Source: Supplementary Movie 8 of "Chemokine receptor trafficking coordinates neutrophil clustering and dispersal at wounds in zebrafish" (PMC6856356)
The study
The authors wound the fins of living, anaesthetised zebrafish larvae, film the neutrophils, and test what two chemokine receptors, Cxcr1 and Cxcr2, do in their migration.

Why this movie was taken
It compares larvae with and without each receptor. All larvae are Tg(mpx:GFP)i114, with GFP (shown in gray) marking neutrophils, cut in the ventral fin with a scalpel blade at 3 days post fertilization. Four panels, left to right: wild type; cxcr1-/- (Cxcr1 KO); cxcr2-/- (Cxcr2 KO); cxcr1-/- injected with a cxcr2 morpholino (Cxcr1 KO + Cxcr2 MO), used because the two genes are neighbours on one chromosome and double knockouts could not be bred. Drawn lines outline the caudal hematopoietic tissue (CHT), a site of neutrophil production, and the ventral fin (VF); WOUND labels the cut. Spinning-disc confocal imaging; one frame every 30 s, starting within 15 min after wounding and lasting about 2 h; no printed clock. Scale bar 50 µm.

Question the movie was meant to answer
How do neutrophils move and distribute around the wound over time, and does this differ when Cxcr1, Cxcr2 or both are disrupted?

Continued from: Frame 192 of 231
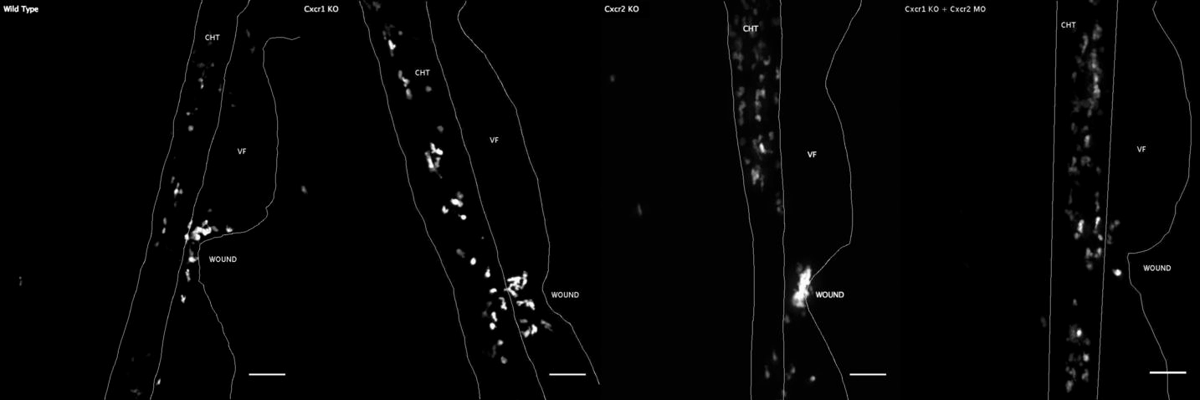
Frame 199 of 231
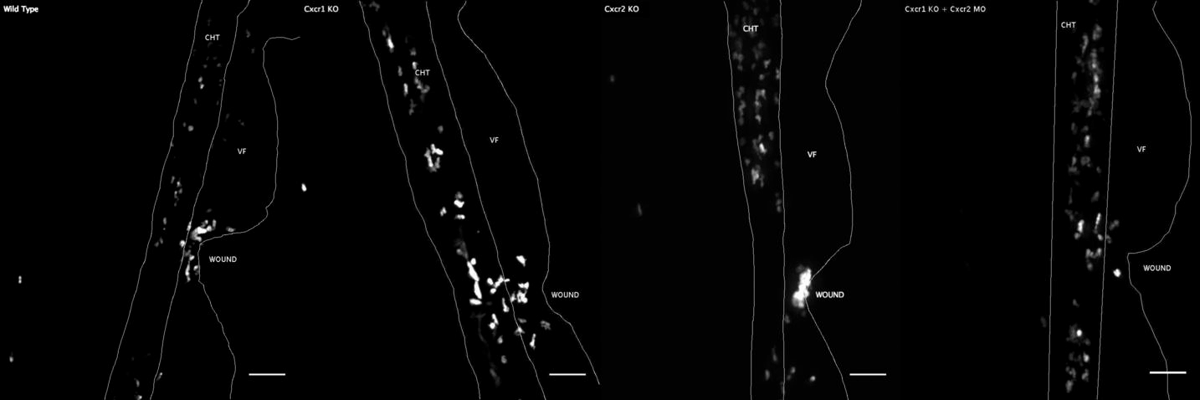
Cxcr1-deficient neutrophils release from one another again, even as their border traffic continues. The fin group forms a touching chain within the first minute, then breaks by about 2.5 minutes: one cell draws away along the fin, another stretches and creeps about 15 µm in the opposite direction, and an elongated cell straddles the CHT border without clearly completing a crossing. Most still lie 20 µm or more from the cut, so separating does not turn into homing.

Inside this CHT, a streak over 100 µm long appears for one frame, and a beaded one appears at wound level a minute later. These are probably neutrophils passing in the blood and smeared during acquisition, so the bright chain there now is not yet evidence of a new cluster.

In the wild type, a neutrophil beside the CHT border appears to crawl roughly 30 µm toward the others at the wound, consistent with continued gathering. The Cxcr2-deficient mass holds, and double-deficient cells do not advance.

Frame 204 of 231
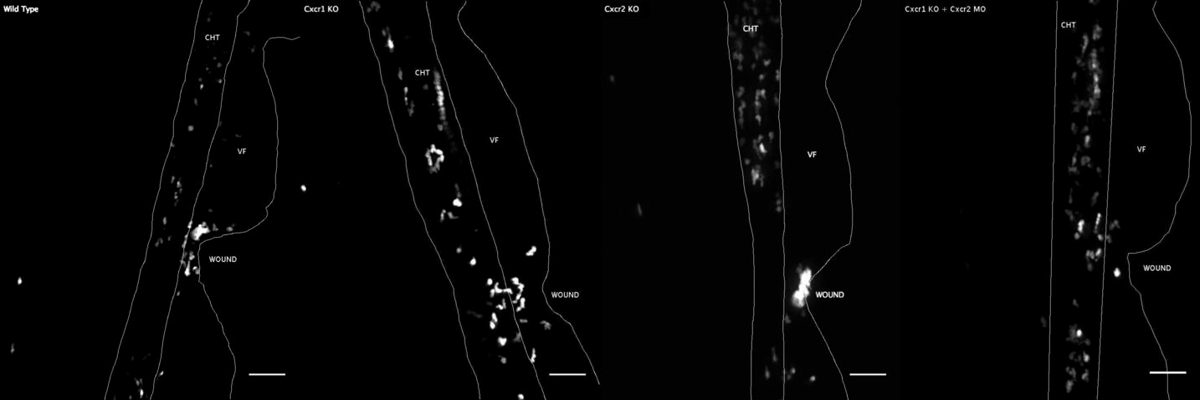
Cxcr1-deficient neutrophils start to reconnect across the CHT border rather than at the wound. Over 2.5 minutes, cells just inside the border stretch across it and almost touch those in the fin, forming a short bridge, while the fin cells facing the cut remain separate from the margin. The cell that had drawn away elongates, moves about 15-20 µm farther from the group toward the fin edge, then shortens, so it is motile but not recalled. Contact between neighbours again seems to be local and short-lived.

The bright chain inside this CHT disappears within 30 seconds, which confirms that it was a passing, smeared cell rather than a cluster. Another beaded streak then appears farther along the CHT, so neutrophils probably still circulate in its vessels.

Wild-type neutrophils condense from separate cells into a tighter knot at the CHT-side corner of the cut, continuing their reshuffling. The Cxcr2-deficient mass holds on the margin, and double-deficient cells make no advance.

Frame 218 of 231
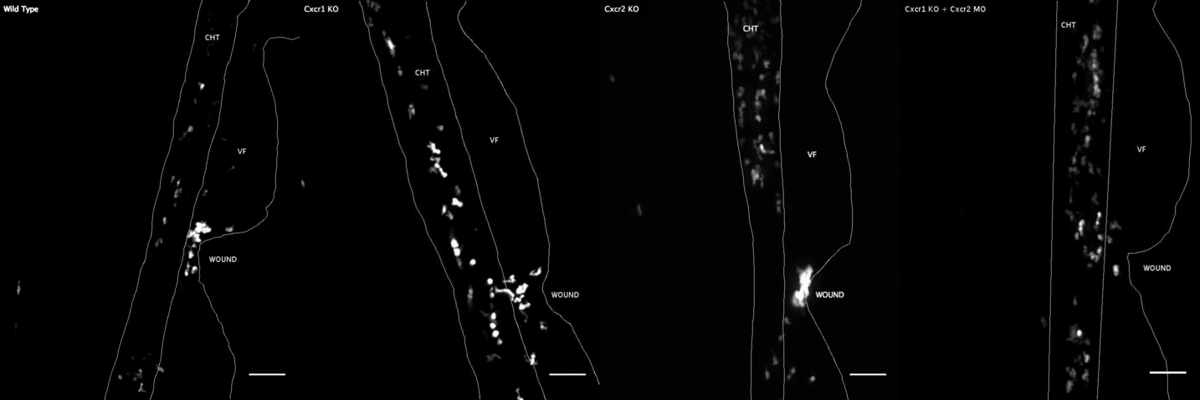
Cxcr1-deficient neutrophils recall the stray fin cell, then lose it again. The stray branches, turns and crawls about 20-25 µm back toward the group in 2.5-3 minutes, touching or nearly touching it as the fin cells condense at the CHT border. It then peels away to the shoulder of the cut and comes within about 10 µm of the margin by 5 minutes, the closest approach yet in this larva. Local attraction and some wound guidance may thus compete within one cell.

The bridge across the border persists as a long, thin neutrophil stretched from the CHT into the fin, without clearly completing its exit. Farther along, the fin cell that had crept away from the group reaches the border and sits astride it. Within this CHT, a ring of neutrophils opens into an elongated chain, so regrouping is not confined to wounded tissue.

Wild-type neutrophils keep their knot at the corner of the cut, while those below it link up and separate again. The Cxcr2-deficient mass holds its place, and double-deficient cells still do not home.

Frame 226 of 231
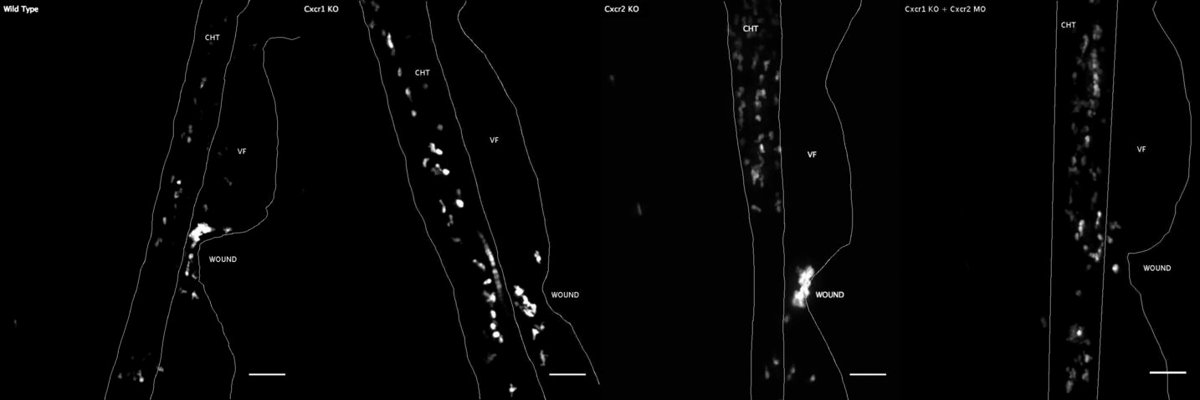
Cxcr1-deficient neutrophils abandon the bridge across the CHT border, gather again in the fin and gain recruits from farther along. The long cell that spanned the border shortens back into the CHT within about 1.5 minutes and rounds up among its neighbours, so reaching into the fin did not commit it to leave. A dimmer cell stretches across the same border and joins the fin group by 2-2.5 minutes. Farther along, two neutrophils astride the border leave it within the first 2 minutes and crawl through the fin toward the others. By 3.5-4 minutes the main group is a compact, elongated cluster separated from the border, roughly 15 µm short of the cut. The stray cell almost touches the fin edge at the wound's shoulder at 1 minute, then creeps about 20 µm along that edge away from the wound. Exit and position thus both stay reversible without Cxcr1, even next to the margin. Another beaded streak beside the border is probably a neutrophil in the blood, not a crawling file.

Wild-type neutrophils tighten their knot at the corner of the cut as those below it spread into a looser line. The Cxcr2-deficient mass remains, and double-deficient cells still do not home.

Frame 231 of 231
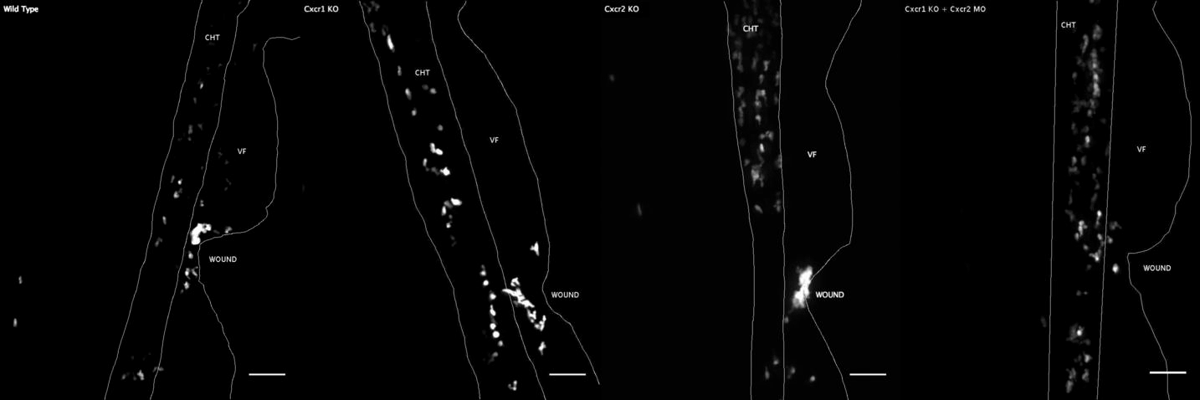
A Cxcr1-deficient neutrophil makes a fast exit from the CHT. It branches within the file of cells at wound level, reaches the border by 1.5 minutes, crosses, and has joined the fin group by 2.5 minutes, moving roughly 30-40 µm. A fin cell had already stretched back to that border, so neutrophil-derived attraction probably helped, though a wound cue lies along the same path. The group lengthens into a branched chain as the cells that left the CHT farther along link up with it, still about 15 µm from the cut. Lacking Cxcr1 thus spares speed and exit but, in this larva, not stable arrival at the margin.

The wild-type knot, the Cxcr2-deficient mass and the double-deficient cells hold their places. After about 2 hours, the wild-type cluster has reshuffled and grown without clearly dispersing, so my suggestion that Cxcr2 favours dispersal rests only on the tighter packing without it. Double-deficient cells left the CHT late and rarely; the closest only crept to within about 10-15 µm of the margin. One larva per genotype, with differing reserves and wound distances, cannot settle each receptor's role.

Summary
Neutrophils leave the CHT, a nearby reserve, crawl to the cut and accumulate there; exit, homing and clustering proved separable. In the wild type, a neutrophil ran to the margin at over 20 µm/min within 3.5 minutes of filming. Its cluster formed by 15 minutes, loosened and re-formed repeatedly, and grew by about half in a second wave of arrivals at 85-95 minutes, without clear dispersal. Cxcr2-deficient neutrophils were at the wound from the start and packed into a persistent mass by 50-70 minutes, while the CHT beside it largely emptied. Cxcr1-deficient neutrophils first exited at about 11 minutes. From 41 minutes they gathered, separated and regathered in the fin, the nearest mostly 12-20 µm short of the margin, and some re-entered the CHT. Double-deficient neutrophils first crossed at about 21-26 minutes; only a few followed, one crept to about 10 µm from the cut, and most stayed in the CHT. Probably wound cues start recruitment, neutrophil-derived signals sustain clustering, and the receptors tune how stably cells home and stay.

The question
The movie answers partly. Wild-type neutrophils reach the cut quickly and stay in a shifting cluster that gains late recruits (frames 8, 32, 83, 192, 231). Without Cxcr2, they form a denser mass that persists (frames 83, 141, 231). Without Cxcr1, they exit late, cluster transiently and remain near the wound but rarely at it (frames 83, 141, 199, 231). With both disrupted, few exit and none clearly arrives (frames 83 to 231). The distributions therefore differ, but one larva per genotype, unequal reserves, CHT-to-wound distances of about 20 µm (wild type and Cxcr2 knockout), 35 µm (double) and 50 µm (Cxcr1 knockout), and possibly incomplete knockdown prevent firm causal claims. The wild type did not clearly disperse, so a role for Cxcr2 in dispersal is suggested, not shown. It fits the study's Supplementary Movie 12, where neutrophils with Cxcr2 restored spread out from a dense cluster over an hour.

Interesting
First, Cxcr1-deficient neutrophils cycled between compact groups and branched single cells, with compact phases about 6-18 minutes apart. Short-lived relay signalling, such as leukotriene B4, could cause this; in other work, clustering zebrafish neutrophils at wounds activate its synthesis after calcium fluxes (PMC7372224). I am confident of the cycling, not of the mechanism; blocking leukotriene synthesis and imaging neutrophil calcium would test it.

Second, exit was reversible: Cxcr1-deficient neutrophils crossed back into the CHT or retracted after reaching into the fin. Retention by Cxcl12-Cxcr4, known in the zebrafish CHT (PMC6684839), may compete with wound cues. I am moderately confident, because overlap in depth could mimic crossing; three-dimensional tracking with a labelled tissue boundary, then Cxcr4 inhibition, would test it.

Third, the Cxcr2-deficient CHT beside the wound lost about two thirds of its neutrophil signal by 63 minutes but only about a fifth farther along, suggesting a recruitment signal of limited range. I am confident of the local loss, but less sure that all those cells went to the wound. Photoconverting CHT neutrophils at set distances and tracing them would show their fate.

Fourth, one-frame streaks, probably neutrophils in the blood, flashed about 30 times in the Cxcr1-deficient CHT, a handful of times without Cxcr2, and were not detected in the other two larvae. Elsewhere, Cxcr2 inhibition reduced neutrophil entry into the bloodstream after injury (PMC5470028), so intact Cxcr2 might permit this traffic here. I am not confident, because the wild type has Cxcr2 too and brightness or depth may differ; fast imaging with labelled vessels would test it.

